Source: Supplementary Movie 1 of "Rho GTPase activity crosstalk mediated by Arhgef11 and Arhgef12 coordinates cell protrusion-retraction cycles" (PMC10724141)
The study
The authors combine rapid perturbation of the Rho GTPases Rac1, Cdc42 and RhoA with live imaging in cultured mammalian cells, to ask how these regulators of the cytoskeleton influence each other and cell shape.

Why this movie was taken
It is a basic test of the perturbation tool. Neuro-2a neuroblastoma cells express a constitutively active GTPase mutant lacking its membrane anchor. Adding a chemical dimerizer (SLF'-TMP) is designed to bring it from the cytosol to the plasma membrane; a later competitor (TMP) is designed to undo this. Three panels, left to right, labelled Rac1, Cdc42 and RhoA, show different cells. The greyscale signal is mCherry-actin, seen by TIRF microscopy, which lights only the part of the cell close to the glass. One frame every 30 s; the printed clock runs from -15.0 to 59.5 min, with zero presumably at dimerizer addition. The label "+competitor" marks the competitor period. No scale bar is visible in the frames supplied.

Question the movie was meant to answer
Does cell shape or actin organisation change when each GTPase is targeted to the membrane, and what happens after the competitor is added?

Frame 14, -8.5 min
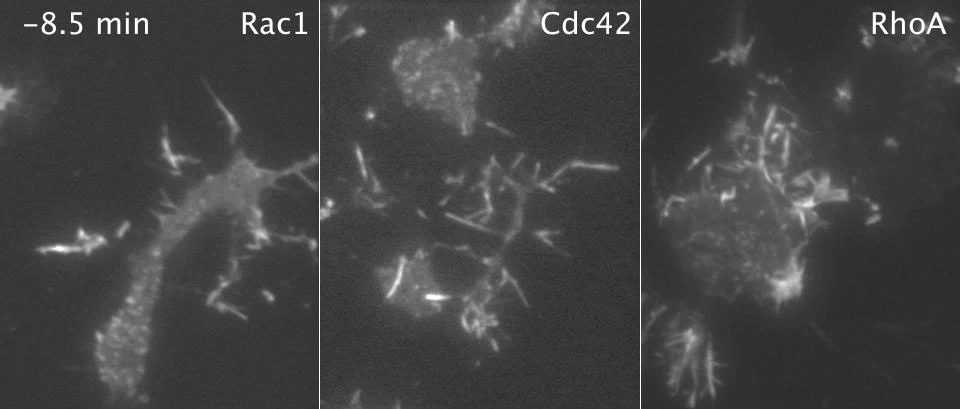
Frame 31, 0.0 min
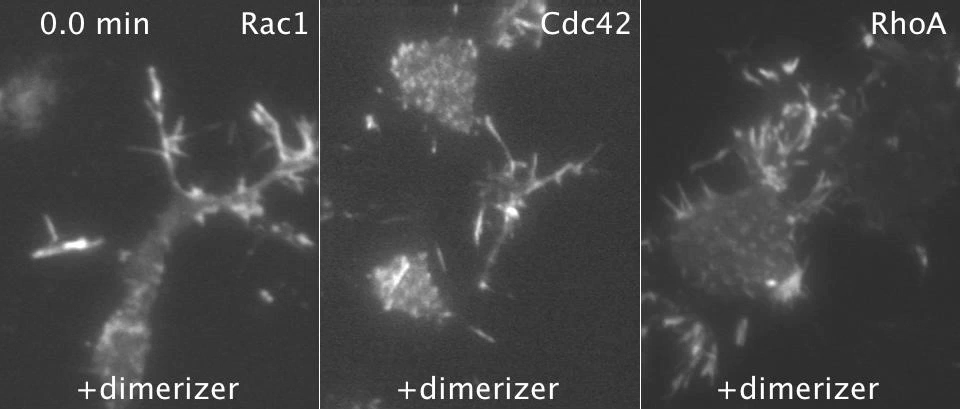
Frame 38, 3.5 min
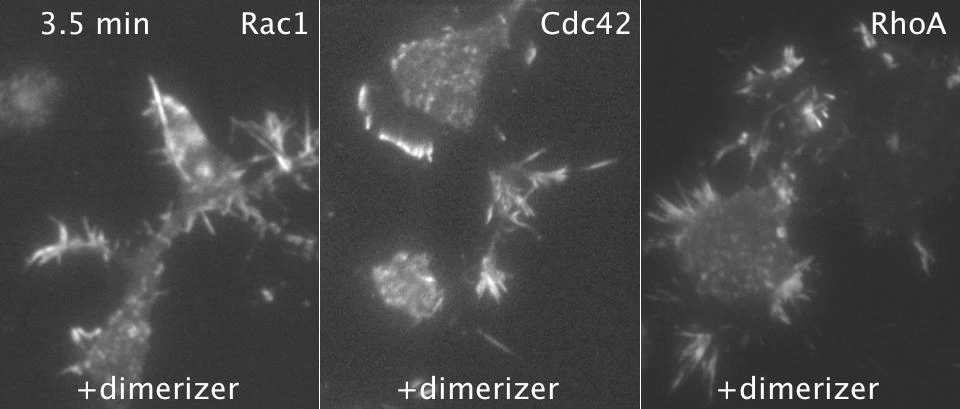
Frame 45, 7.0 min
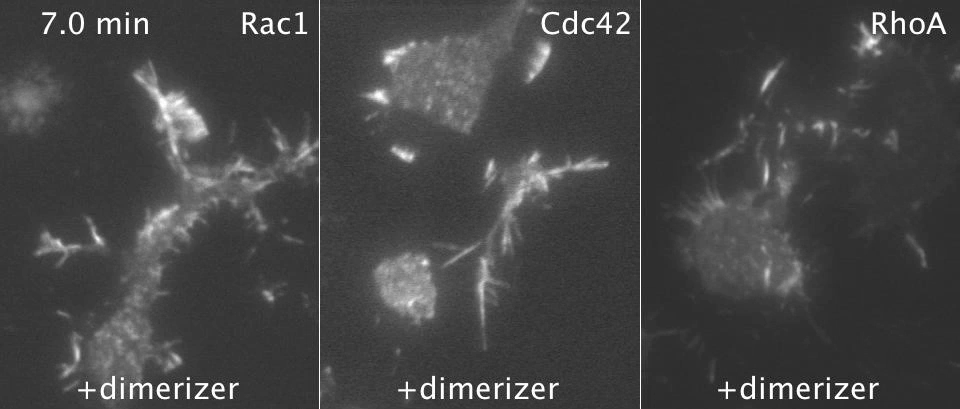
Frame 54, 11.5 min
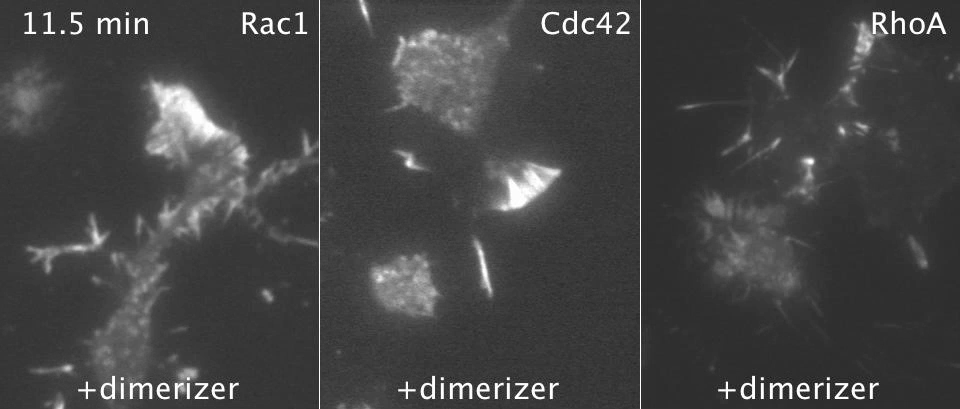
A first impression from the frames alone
Cdc42 recruitment goes with loss of scattered bundles and internal rods; both return after competitor. Seen: before dimerizer the area between patches holds many short straight bundles, and the lower patch carries bright internal rods (-9.0 to -0.5 min). Most scattered bundles drop out at 0.0 min, and the rods are gone by 3.5 min. Fans and then a dense rim dominate to about 39 min. Isolated bundles increase again from about 46-49 min, and the lower patch regains bundles from about 48.5 min. Active Cdc42 is classically linked to filopodia, so fewer bundles in the recruited state is unexpected. Inference: Arp2/3-driven rim assembly may outcompete formin or Ena/VASP bundles for actin monomer; competition of this kind is known in other cells. Caution: the first loss falls in the single step in which all three panels jump, so a focus change may have started it. A focus change fits less well with an absence of more than 30 min followed by return.

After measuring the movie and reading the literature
Active Cdc42 swaps scattered actin spikes for sheets
In one filmed field of neuroblastoma cells, pulling an always-on Cdc42 to the membrane was followed by loss of most scattered actin spikes near the glass while broad actin sheets formed, and about half of the spikes came back after the drug was competed off.

The tests that would settle cause, namely vehicle addition, Arp2/3 or formin inhibition, 3D imaging and more cells, cannot be run from these files. What follows is one Cdc42 field, with rods in one patch.

Before dimerizer, a speckled upper cell and a smaller lower patch flank a branched process and many short actin bundles. After recruitment of GTP-locked Cdc42, thin bundles fall away and fans, then a dense rim, appear. Thin-ridge length outside patches and rim drops from 703 skeleton pixels per frame to 66 and climbs back to 262. The loss is real and the return partial. The baseline was rising, from 403, so the last minutes exaggerate the drop.

About 60% of the loss falls in the single step at 0.0 min, where all three panels jump. Rac1 and RhoA do not lose ridges beyond their own range there, and the Cdc42 cell's patch gets sharper. Rods survive that step and fade at 1.0 min. RhoA later loses ridges too, so loss is not unique to Cdc42. The claimed rod absence of over 30 min is too strong: rods are clear at 24.0 min, in the very image printed as Fig. 1b, and the late return is dim.

Competition for monomer by the rim is not supported. Levels are inverse, but frame-to-frame changes are not. Most loss precedes most rim growth. The lower patch loses rods without a rim and, in one defocused frame, looks like a separate cell.

Fewer filopodia is not unexpected for this mutant. Cdc42/Q61L gives broad lamellipodia and few filopodia in fibroblasts, and Arp2/3 inhibition reverts this. A similar shift here is inference. A Rac route is not supported, since Cdc42 recruitment did not raise the Rac sensor in these cells (n=36). The source paper prints the sequence and calls Cdc42 protrusions filopodial, lamellipodial and reversible, without describing bundle loss.

One thin process stays at the glass in the Cdc42 channel at 24 min, while its actin is reduced to about 1.3 grey in a seven-frame average, against 38 at frame 56. That speaks weakly against lifting for this process only. An ordinary retraction fibre would look the same, and actin later re-enters from above. Nothing here goes clearly beyond a live, partly reversible case of a known Cdc42/Q61L effect.

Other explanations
1. Rim outcompetes bundles for actin monomer (first reader), about 8%. For: inverse levels (Spearman -0.72). Against: frame-to-frame changes uncorrelated (rho 0.11 in dimerizer); about 72% of the ridge loss is reached in frames 31-37, when only about a third of the eventual rise in bright area has occurred, and in a second measure about 93% of loss by frame 42 against about 16% of the rise in bright signal (that ridge count has a constant floor near 1,070, subtracted); rods vanish in a lower patch with no rim that looks like a separate cell (one frame). In mast cells the antagonism was for active Cdc42, not monomer (PMC11378572).
2. Bundles lift out of the TIRF layer, about 20%. For: TIRF alone cannot exclude it. Against, 1 process only: a thin line stays at the glass in the Cdc42 channel while its actin contrast is about 1-2 grey, against tens of grey earlier.
3. Focus change or unrecorded pause at addition as main cause, about 7%. For: joint jump, and most loss in that step. Against: no comparable loss in Rac1/RhoA, patch sharper, rods outlast it, loss lasts.
4. Fluctuation or response to addition itself, about 5%. For: baseline nearly doubled; no vehicle control. Against: depth, duration, fan onset. The 74% (n=77) and 92% (n=61) scores in Fig. 1b are for protrusion and reversal, not bundles.

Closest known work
PMC6678527 (opened passages) is nearest: same mutant, same bias from filopodia to broad lamellipodia, Arp2/3 inhibitor reverts it. Left as new: an acute, partly reversible loss of pre-existing bundles followed live in Neuro-2a cells, in one field.
PMC9511706 (opened): active Cdc42-L61 drives lamellipodia-like structures via N-WASP and Rac in melanoma cells; bundle loss not the subject.
PMC11378572 (opened): Arp2/3-formin competition for active Cdc42, not monomer, in mast-cell waves.
PMC7882613 (opened): Arp3 loss raises FMNL formins and filopodia; the converse manipulation.
PMC3817791 (abstract only): Cdc42 does not restore lamellipodia without Rac.

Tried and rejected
Whole-panel fine contrast: mixes rim and bundles. Two rod filters: puncta counted as rods. Lower-right box: contaminated by the printed label. Middle-gap box: partly masked by the fan. My earlier statement that the thread had no actin: withdrawn after a check. Refilling of the thread in place: not supported by a check. A Rac route: not supported by a check. Other movies were not opened because none shows Cdc42 with actin.

